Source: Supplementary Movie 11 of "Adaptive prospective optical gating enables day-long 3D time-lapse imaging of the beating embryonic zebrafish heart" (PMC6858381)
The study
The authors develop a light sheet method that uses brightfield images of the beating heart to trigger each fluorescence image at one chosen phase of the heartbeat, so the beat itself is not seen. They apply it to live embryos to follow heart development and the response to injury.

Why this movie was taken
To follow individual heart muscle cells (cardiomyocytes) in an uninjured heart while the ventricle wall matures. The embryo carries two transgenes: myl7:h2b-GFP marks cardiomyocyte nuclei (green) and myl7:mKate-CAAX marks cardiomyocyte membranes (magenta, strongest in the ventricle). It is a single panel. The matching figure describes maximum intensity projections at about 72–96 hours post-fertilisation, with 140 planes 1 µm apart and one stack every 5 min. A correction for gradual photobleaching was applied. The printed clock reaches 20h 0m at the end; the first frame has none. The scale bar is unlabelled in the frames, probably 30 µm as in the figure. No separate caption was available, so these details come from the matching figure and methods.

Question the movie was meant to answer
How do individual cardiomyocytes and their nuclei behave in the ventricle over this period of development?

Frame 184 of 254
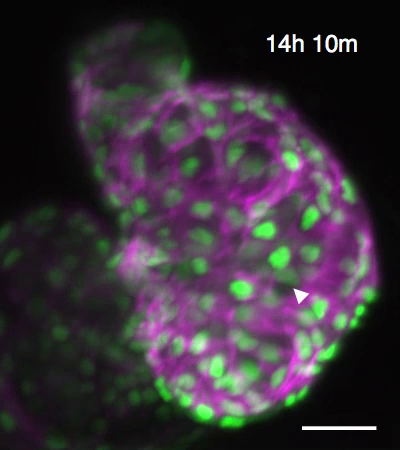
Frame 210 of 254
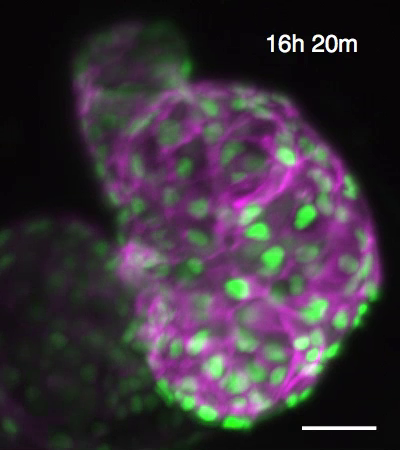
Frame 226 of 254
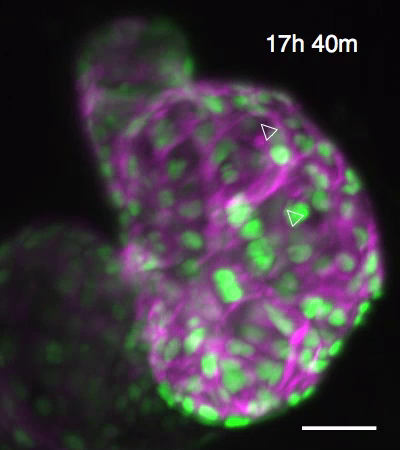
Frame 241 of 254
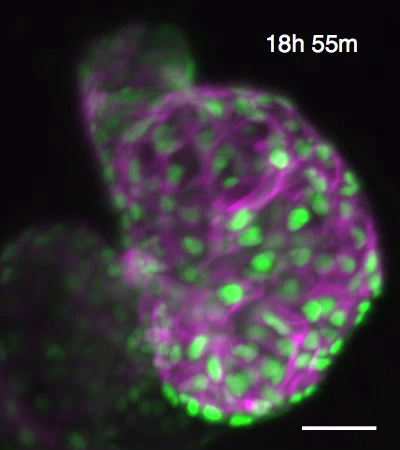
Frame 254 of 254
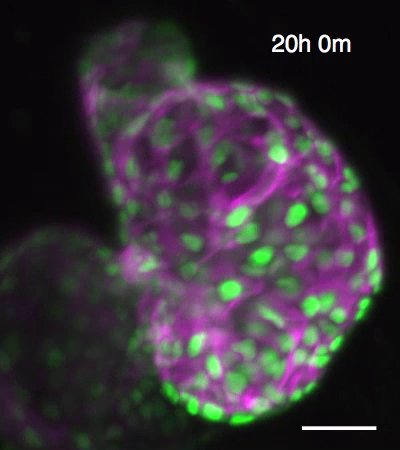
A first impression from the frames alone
One daughter slides inward after mitosis and stays stretched for hours while its sister stays near the edge. Seen: a cell beside the strand separates its chromatin at about 16h 10m. The daughter nearer mid-wall stays rounded past the strand until about 16h 55m, then becomes long and narrow and lies deeper in the projected wall by 17h 40m. It keeps that shape to 20h 0m. The sister probably remains near the edge, and other neighbours hardly move. Known: cytokinesis and respreading usually give both daughters similar shapes, and trabeculae can form by cardiomyocyte delamination. Inference: division may have released one daughter from the outer layer into a ridge, so that sister fates differ. Projection hides depth, so layer entry is not shown.

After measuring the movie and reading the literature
One daughter cell moves inward and stretches
After one heart muscle cell division in a single living zebrafish heart, one daughter nucleus moved about 16 micrometres further from the edge of the projected heart and stayed about three times as long as wide, while its sister stayed compact and moved little; the flat projection cannot show whether it left the outer wall layer.

The key test cannot be run here: the movie is a maximum projection, so neither sister's depth is known. The one repeat test available went against a general rule. What remains is one clear event in one heart.

A heart muscle cell beside the lower membrane strand divides at about 16h10, with the authors' arrowhead on it. The inner daughter can be followed without a gap to the end. It is compact for about 40 minutes, then lengthens from frame 218. Its aspect ratio reaches 2.8 at frame 227 and 3.7 at 240, and is 3.1 at 20h00, when it is already shorter. Its distance from the projected outline goes from 14.5 to 30.6 µm. The sister goes from 9.0 to 12.9 µm and ends round, though a rim nucleus overlaps it and its path was hand-guided. Drift is about 1 µm.

The shape is unusual in this movie. Five daughters from three other non-rim divisions never exceeded 1.96. At frames 246 and 254 the daughter is the longest non-rim nucleus measured, the next being near 2.1-2.2; at 230 another, probably merged, object reached 3.39. So the elongation occurred in 1 of 4 non-rim divisions.

The first reader's picture of a cell passing a fixed strand needs changing. Membrane brightens on the outer side of the daughter as it starts to lengthen, from 1.23 to 2.31 times the ventricle mean, and later falls to 1.55. The inner side stays bright throughout, so a switch of the strand is not shown. One mid-wall neighbour moves about 7 µm toward the strand, so the surroundings are not still.

The cause is untested. The daughter may have entered a ridge, or slid within the curved outer layer. The nucleus may be stretched, or flat and turned edge-on; a rim nucleus seen from the side looks as narrow. Local folding could also contribute. The only other movie opened has no nuclear label and ends at 8h.

The source paper holds most of the idea. Fig. 6b shows this division up to separation. The text reports rapid daughter migration and proposes that division can be followed by inward migration of one daughter, shown in 3D for another cell. Other work links shape change to delamination and crowding to delamination. What is left as new is modest: a lasting difference in nuclear shape between two sisters, in one event. The z-stacks would decide what it means.

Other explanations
1. The inner daughter slides within the curved outer layer: about 40%. For: distance from the projected outline is not depth. Against: nothing decisive; z-stacks needed.
2. A flattened nucleus turned edge-on, without true stretching: about 45%, compatible with either location. For: width falls as length rises; a rim nucleus seen edge-on also has an aspect ratio of about 3. Against: none in these data.
3. Local folding or strand contraction carries the cell: about 25%. For: a mid-wall nucleus moves about 7 µm the other way and the membrane bulb brightens and later dims. Against: sister moves about 4-5 µm and neighbour A about 3 µm.
4. A different cell came into view: under 5%. Against: continuous through frames 216-227.
5. Drift, phase slip or bleaching: under 3%. Against: about 1 µm drift, glitch frames excluded.
Rivals 1-3 overlap, so percentages do not add to 100.

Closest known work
Nearest: PMC6858381 (source; passages, Fig. 6 and Supplementary Fig. 5 opened). Same: this very division up to separation, and the idea that a daughter migrates inward after division. Left as new: about 4 h of follow-up of this pair, with one nucleus long and its sister compact, in one event.
PMC7000217 (passages opened): delaminating zebrafish cardiomyocytes change shape and contacts while compact-layer cells do not. Differs: 3D single-cell membranes; passages read do not follow sisters.
PMC8375320 (review, passages opened): summarises Priya et al. 2020, proliferation and crowding trigger delamination. Primary paper not opened.
PMC11408654 (passages opened): atrial cardiomyocytes elongate from 76 hpf. Differs: atrium.
PMC5477525 and PMC12460811 (passages opened): Nrg2a and snai1b control trabeculation or delamination; no sister tracking in passages read.
PMC4826812 (mouse lineage tracing, oriented division): could not be opened.

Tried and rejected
Automatic tracking failed for the sister and several neighbours because of overlap with rim nuclei; hand-checked waypoints replaced it. The first population check excluded very long nuclei, including the target, and was repeated without that limit. Loss of the old inner membrane was tested and not found, so a strand switch is not claimed. Repeat of the elongation in three other non-rim divisions was measured and not found. My earlier statement that sisters became unequal in all three of those was too strong: in b and e one sister was lost or merged, while in g both stayed visible and came to overlap. Three or four rim or edge divisions (a, c, d, h) were viewed but not measured, because nuclei there are edge-on or overlap. Drift and nucleus swap were rejected.

